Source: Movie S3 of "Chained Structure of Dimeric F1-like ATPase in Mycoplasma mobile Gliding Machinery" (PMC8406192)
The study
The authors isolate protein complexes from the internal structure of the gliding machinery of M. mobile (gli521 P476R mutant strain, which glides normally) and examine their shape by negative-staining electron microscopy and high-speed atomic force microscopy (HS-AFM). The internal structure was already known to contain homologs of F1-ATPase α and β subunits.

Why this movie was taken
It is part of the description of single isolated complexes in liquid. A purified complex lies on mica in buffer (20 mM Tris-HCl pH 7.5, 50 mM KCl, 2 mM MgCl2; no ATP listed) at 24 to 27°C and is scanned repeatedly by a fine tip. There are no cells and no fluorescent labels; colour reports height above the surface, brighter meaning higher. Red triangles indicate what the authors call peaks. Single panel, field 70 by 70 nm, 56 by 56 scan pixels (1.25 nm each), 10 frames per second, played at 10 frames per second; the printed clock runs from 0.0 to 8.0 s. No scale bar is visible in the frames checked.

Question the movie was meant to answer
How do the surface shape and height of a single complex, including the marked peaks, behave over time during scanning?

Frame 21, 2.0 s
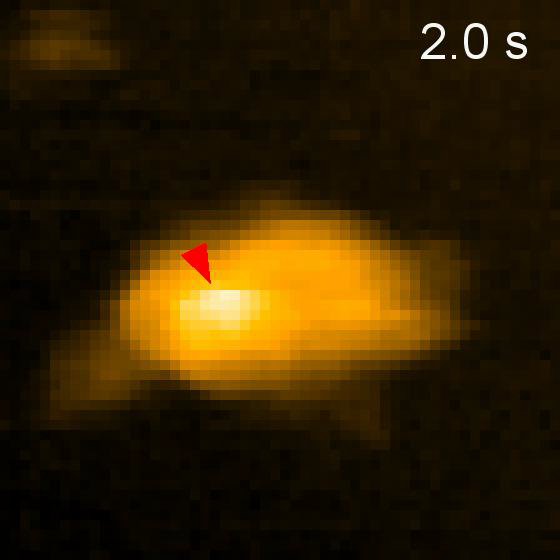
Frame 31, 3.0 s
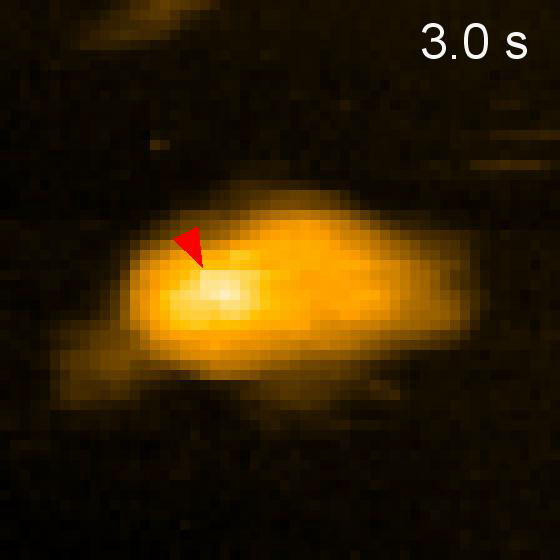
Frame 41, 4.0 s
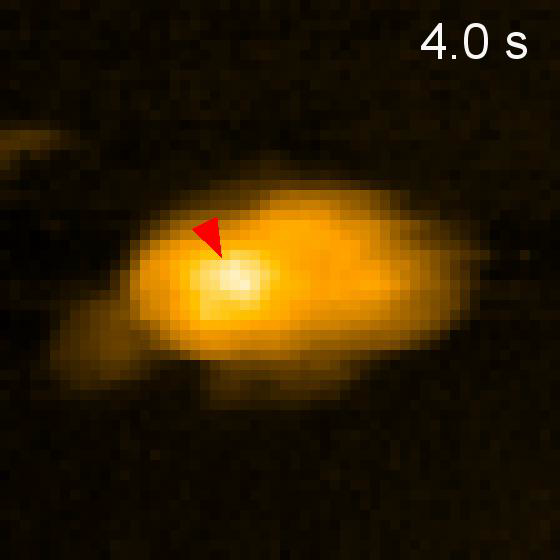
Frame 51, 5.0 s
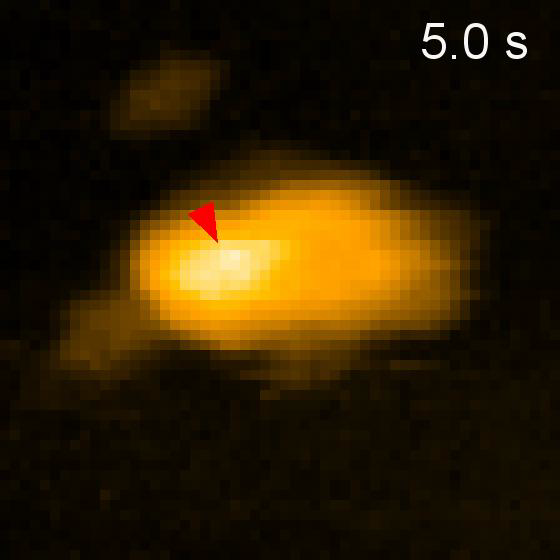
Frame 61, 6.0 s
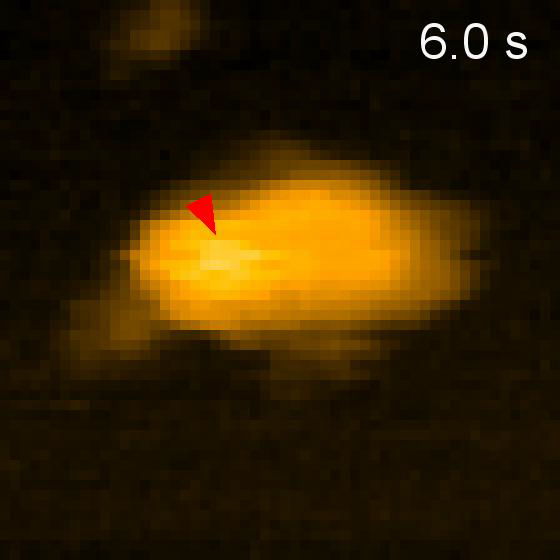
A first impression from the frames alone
Two domains are lost one at a time, and both halves end at nearly the same lower level. Seen: two peaks at 1.3 s, one by 1.6 s, and none at 7.0 s. The notes place each drop within about one scan (1.4 s and 6.9 s). After the second loss, the half beside the tail matches the height colour the other half has held since 1.5 s, so the two steps end on nearly one flat level. Inference: each twin unit may have a discrete weak layer, with an upper part that detaches or flattens above a sturdier base. Random tip damage would more likely leave two different residual heights. Established: later cryo-EM shows two bridged F1-like hexamers. A layered failure within each hexamer would be a mechanical property not given in the background. One complex cannot establish it.

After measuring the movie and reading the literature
Two peaks lost singly, leaving similar bases
In one twin bacterial motor complex, two bumps vanish one after the other during scanning and leave both halves at nearly the same lower height, which the source paper already shows, plots and explains as stalk proteins being pulled out of their rings by the probe.

The complex is a dimer of F1-like ATPase units with its two-peak face towards the tip. The first reader saw the peaks vanish singly and both halves end at nearly one level. That is confirmed for 2 of 2 peaks in this 1 complex. It does not repeat in the 3 other movies opened: Movie S2 keeps both peaks for its 2 s, S1 shows the face without peaks, and S4 is clipped.

Tests of cause could not be run: there is no force series, no second complex that loses its peaks, and no identified lost piece.

I took height from the green channel, which keeps rising where red saturates, using the scale of Fig 3I. The far peak falls from 14.7 to 10.1 nm at 1.4-1.5 s, and the tail-side peak from 13.4 to about 9.9 nm at 6.9 s. Across three box sizes and five baselines, the final levels differ by 0.17-0.25 nm, against steps of 2.8-4.5 nm. They are near-equal, not identical.

The paper already shows these frames in Fig 3I and the profiles in Fig 3J, with a flat final level near 9.5 nm. It reports the loss in most particles and assigns the peak to MMOB1630, the gamma-like stalk, pulled from its ring by the cantilever. Two like rings left behind would have like heights, so no new weak layer within the hexamer is needed. The residual is close to the ~10.7 nm ring face in Movie S1, EM shows a stalk, and the 1.4 s scan has a streak that suggests dragging. Tip-driven removal is known elsewhere.

Several measurements go against this reading or weaken it. My steps are smaller than the reported 6 and 5 nm, and in the opposite order. The lost area is 9-10 nm wide, and no ring dimple or shed piece was resolved. The baseline rises ~0.5-0.6 nm in both loss scans, and the tail rises too in the second, though these revert while the losses last. Half-volumes are too baseline-sensitive to prove detachment.

One small feature was not found in the passages read: a one-scan dip of 1.2-1.5 nm in the tail-side peak at 6.0 s, with recovery, 0.9 s before its loss. It is one event and may be a scanning fault. A slow sinking before it is withdrawn, since its sign depends on the baseline.

Verdict: real in one complex, and already in the source paper. The detachment is supported but its cause and the lost subunit remain inferred.

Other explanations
1. Domain flattened or pressed in, not removed (~13%). For: the dip and recovery at 6.0 s shows this peak can drop without being lost. Against: little height gained elsewhere (11-15 nm3 against 430-760 nm3 lost). Weak: half-volumes depend on baseline; the far half 'loses' 229 nm3 at the second step without losing a peak, about what the 0.6 nm baseline change gives.
2. Display saturation (~2%). Red saturates, green does not.
3. Tip change or feedback error (~5%). For: in frame 70 the baseline rises 0.78 to 1.42 nm and the tail 3.49 to 4.09 nm for one scan; frame 15 has a baseline rise of ~0.5 nm. Against: these revert while each loss lasts, and each loss is confined to one half (raw other-half change +0.44 and +0.22 nm, against 2.0 and 2.8 nm drops).
4. A weak layer within the hexamer itself (first reader; ~5%). Not needed, as the residual height is close to that of the ring face.
5. Spontaneous loss without the tip (a rival on cause, ~25%). Not excluded: no force series.

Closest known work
PMC8406192 (opened; nearest): same movie, same plot, same detachment explanation. Left over: only the one-scan dip at 6.0 s and the measured 0.17-0.25 nm residual difference.
PMC11864180 (opened in part): cryo-EM of the dimer; gamma has a coiled coil and globular domain, GliD bridges bind near the alpha C terminus; no HS-AFM of the loss in the passages read.
PMC7496922 (opened in part): HS-AFM tips strip streptavidin from biotin; same kind of cause, other system.
PMC11852755 (opened in part): review, cites the source for structure.
PMC8262943, PMC10823521: seen in search only.

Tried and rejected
Slow decline of the tail-side peak: -0.10 to +0.10 nm/s across five baselines; withdrawn.
Exact equality of plateaus (0.01 nm): region chosen by height; replaced by 0.17-0.25 nm.
'The tail does not change at the losses': wrong for frame 70, where it rises 0.6 nm for one scan.
Volume loss as proof of detachment: far half 3473, 2820, 2591 nm3 and tail half 3361, 3273, 2773 nm3, baseline-sensitive and tip-broadened.
Shed piece: 2-4 nm high mobile blob in many scans from frame 15 on, but also in frame 4, and similar ones in S4; not evidence.
Ring dimple after loss: only ~0.3 nm texture, no ring.
Saturation: green not clipped.

